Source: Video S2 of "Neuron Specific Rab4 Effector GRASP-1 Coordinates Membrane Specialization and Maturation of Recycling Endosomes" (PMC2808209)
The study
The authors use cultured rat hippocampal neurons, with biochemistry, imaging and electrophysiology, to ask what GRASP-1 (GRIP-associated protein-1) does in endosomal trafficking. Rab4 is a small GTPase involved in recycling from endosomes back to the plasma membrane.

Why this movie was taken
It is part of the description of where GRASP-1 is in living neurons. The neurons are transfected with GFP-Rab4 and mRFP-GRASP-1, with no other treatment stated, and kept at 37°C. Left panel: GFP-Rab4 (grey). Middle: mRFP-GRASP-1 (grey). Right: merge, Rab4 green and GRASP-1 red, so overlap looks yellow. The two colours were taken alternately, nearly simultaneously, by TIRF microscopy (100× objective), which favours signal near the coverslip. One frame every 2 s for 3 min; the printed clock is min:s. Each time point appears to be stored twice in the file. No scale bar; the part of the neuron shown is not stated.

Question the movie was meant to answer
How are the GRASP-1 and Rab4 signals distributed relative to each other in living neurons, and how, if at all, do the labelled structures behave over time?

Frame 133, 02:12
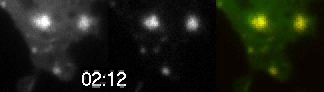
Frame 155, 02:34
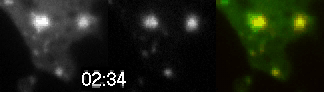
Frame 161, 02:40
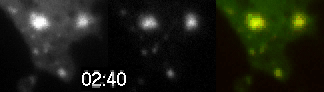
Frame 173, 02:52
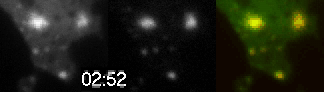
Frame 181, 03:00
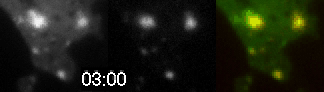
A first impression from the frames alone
One compartment is polarised: GRASP-1-poor Rab4 membrane on one side, double-labelled membrane leaving or separating on the other. Seen: a Rab4-rich flank with little GRASP-1 appears on the margin-facing side at 02:30-02:34, again at 02:38, and at 02:54-03:00. During the first two episodes, the opposite side shows a double-labelled strand and then a separate spot. The other cluster shows no matching offset, which argues against channel misalignment. Inference: one sorting compartment may keep two spatially distinct routes, one containing GRASP-1 and one not. Repeated docking of GRASP-1-poor Rab4 carriers at one face is an equally good reading. The notes treat the flank and the strand separately.

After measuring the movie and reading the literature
Lopsided Rab4 cluster, but no fixed exits
In one living neuron, one large cluster of endosomal membrane shows extra Rab4 without matching GRASP-1 on the side facing the cell edge late in the movie, but this side is not constant, and spots carrying both proteins move away on both sides, so two fixed exit routes are not shown.

What the claim most needs cannot be tested: there is no second Rab4 recording, no simultaneous exposure and no cargo label. The event count does not favour it either. Of two double-labelled spots that start near the cluster and end clearly farther away, one is on the supposed double-labelled side and one on the supposed GRASP-1-poor side.

Rab4 marks endosomes that return membrane to the cell surface; GRASP-1 binds active Rab4. The first reader proposed that one cluster has a GRASP-1-poor Rab4 face and an opposite face releasing membrane with both proteins.

The lopsidedness is real late in the movie, in one cluster of one cell. The green channel lies about 0.9 pixel up and left of the red throughout, towards the reported flank, so the raw merge overstates it and the other cluster is not a clean control. After correction, the left cluster at 150-180 s still has excess Rab4 above the 95% point of a simulated no-flank case in 16 of 16 time points, upper left in 14; the right cluster has 0 of 16. Added shifts of 0.3-0.5 pixel do not remove it. Only 4 of 16 exceed the largest simulated value, and the simple green/red ratio does not separate the clusters. Faster red fading may contribute.

It is not a fixed face or a set of episodes. Excess is present in many earlier time points, at other angles: 6 of 30 upper left, 13 lower left and 11 upper right in the first minute. The right cluster then has its own, in 29 of 30, mostly on its opposite, outer side.

The lower-right strand and spot exist: a spot in both colours shifts at 02:28-02:38 and then stays. On the margin side, another double-labelled spot moves away at 00:50-01:14 beside a Rab4-rich neck, the sequence printed as Figure 3H. That spot was already separate at time zero, and budding of the lower-right spot is not resolved. Exit from the cluster is therefore unproven on either side.

The paper reports GRASP-1 on only a subdomain of large Rab4 endosomes in fixed cells, and mobile double-labelled structures that dock and fuse. Figures 8, 9 and 11 and supplementary Figures S2, S5 and S6 do not show the live flank. Rab4 vacuoles with distinct outgrowths are known in melanocytes (PMC6151265).

The best reading is Rab4-rich, GRASP-1-poor membrane on, or resting against, a mixed cluster, its side changing. Which of these it is, and which way membrane flows, is untested.

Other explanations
1. Docked or lingering GRASP-1-poor Rab4 carriers (about 45%; overlaps with the favoured reading). For: Rab4-rich patches just left of the cluster at 02:54-03:00. Against: no arrival was tracked.
2. Misalignment alone (about 5%). For: a 0.9 px shift in the same direction. Against: late excess persists with additional shifts and is absent in the right cluster.
3. Motion between alternating exposures (about 5%). Median cluster step 0.57 px, 95% 1.7 px per 2 s; too small for a flank in 16 of 16 points. Individual fast carriers are not excluded.
4. Bleaching or TIRF depth as a contributor (about 20%). For: left-cluster mRFP drops faster than GFP. Against: uniform loss does not select one side, and puncta ratio rises only from 1.06 to 1.17. Depth cannot be measured here.
5. Stable polarised compartment with separate GRASP-1-poor and GRASP-1-bearing exits (about 5%). Against: changing side; one spot moving away on each side; no budding shown; no GRASP-1-poor carrier seen leaving the flank.

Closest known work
Nearest: PMC2808209 (source, opened). Same proteins and recording, GRASP-1 on part of Rab4 endosomes, a spot with a Rab4-rich neck in Fig 3H. Left over: a live, registered, time-resolved measure of the one-sided excess in one cell; no new biological principle.
Next: PMC6151265 (opened in part): Rab4A organises sorting-endosome domains in melanocytes; live Rab4A rings with emanating vesicles positive for syntaxin 13. Different cell and markers, no GRASP-1.
PMC9359993 (abstract only): kiss-and-run of Rab5 vesicles with sorting endosomes, relevant to docking.
PMC11449124 (opened at keywords): LRBA on Rab4 endosomes; nothing on sidedness in the passages read.

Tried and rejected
Raw cluster centroids mixed asymmetry with the channel shift. Unregistered angular maps exaggerate the up-left flank in both clusters. Discrete episodes rejected. GFP/mRFP ratio cut rejected as non-specific: right cluster passes in 12 of 16 late points. Sector mRFP missed the lower-right spot because of cluster drift; peak tracking found it. Earlier wording that the margin-side spot 'leaves' the cluster is withdrawn: its track is separate from time 0. Saturated cores were not interpreted. Not possible here: simultaneous exposure, further cells, Rab5/Rab11/cargo labels.

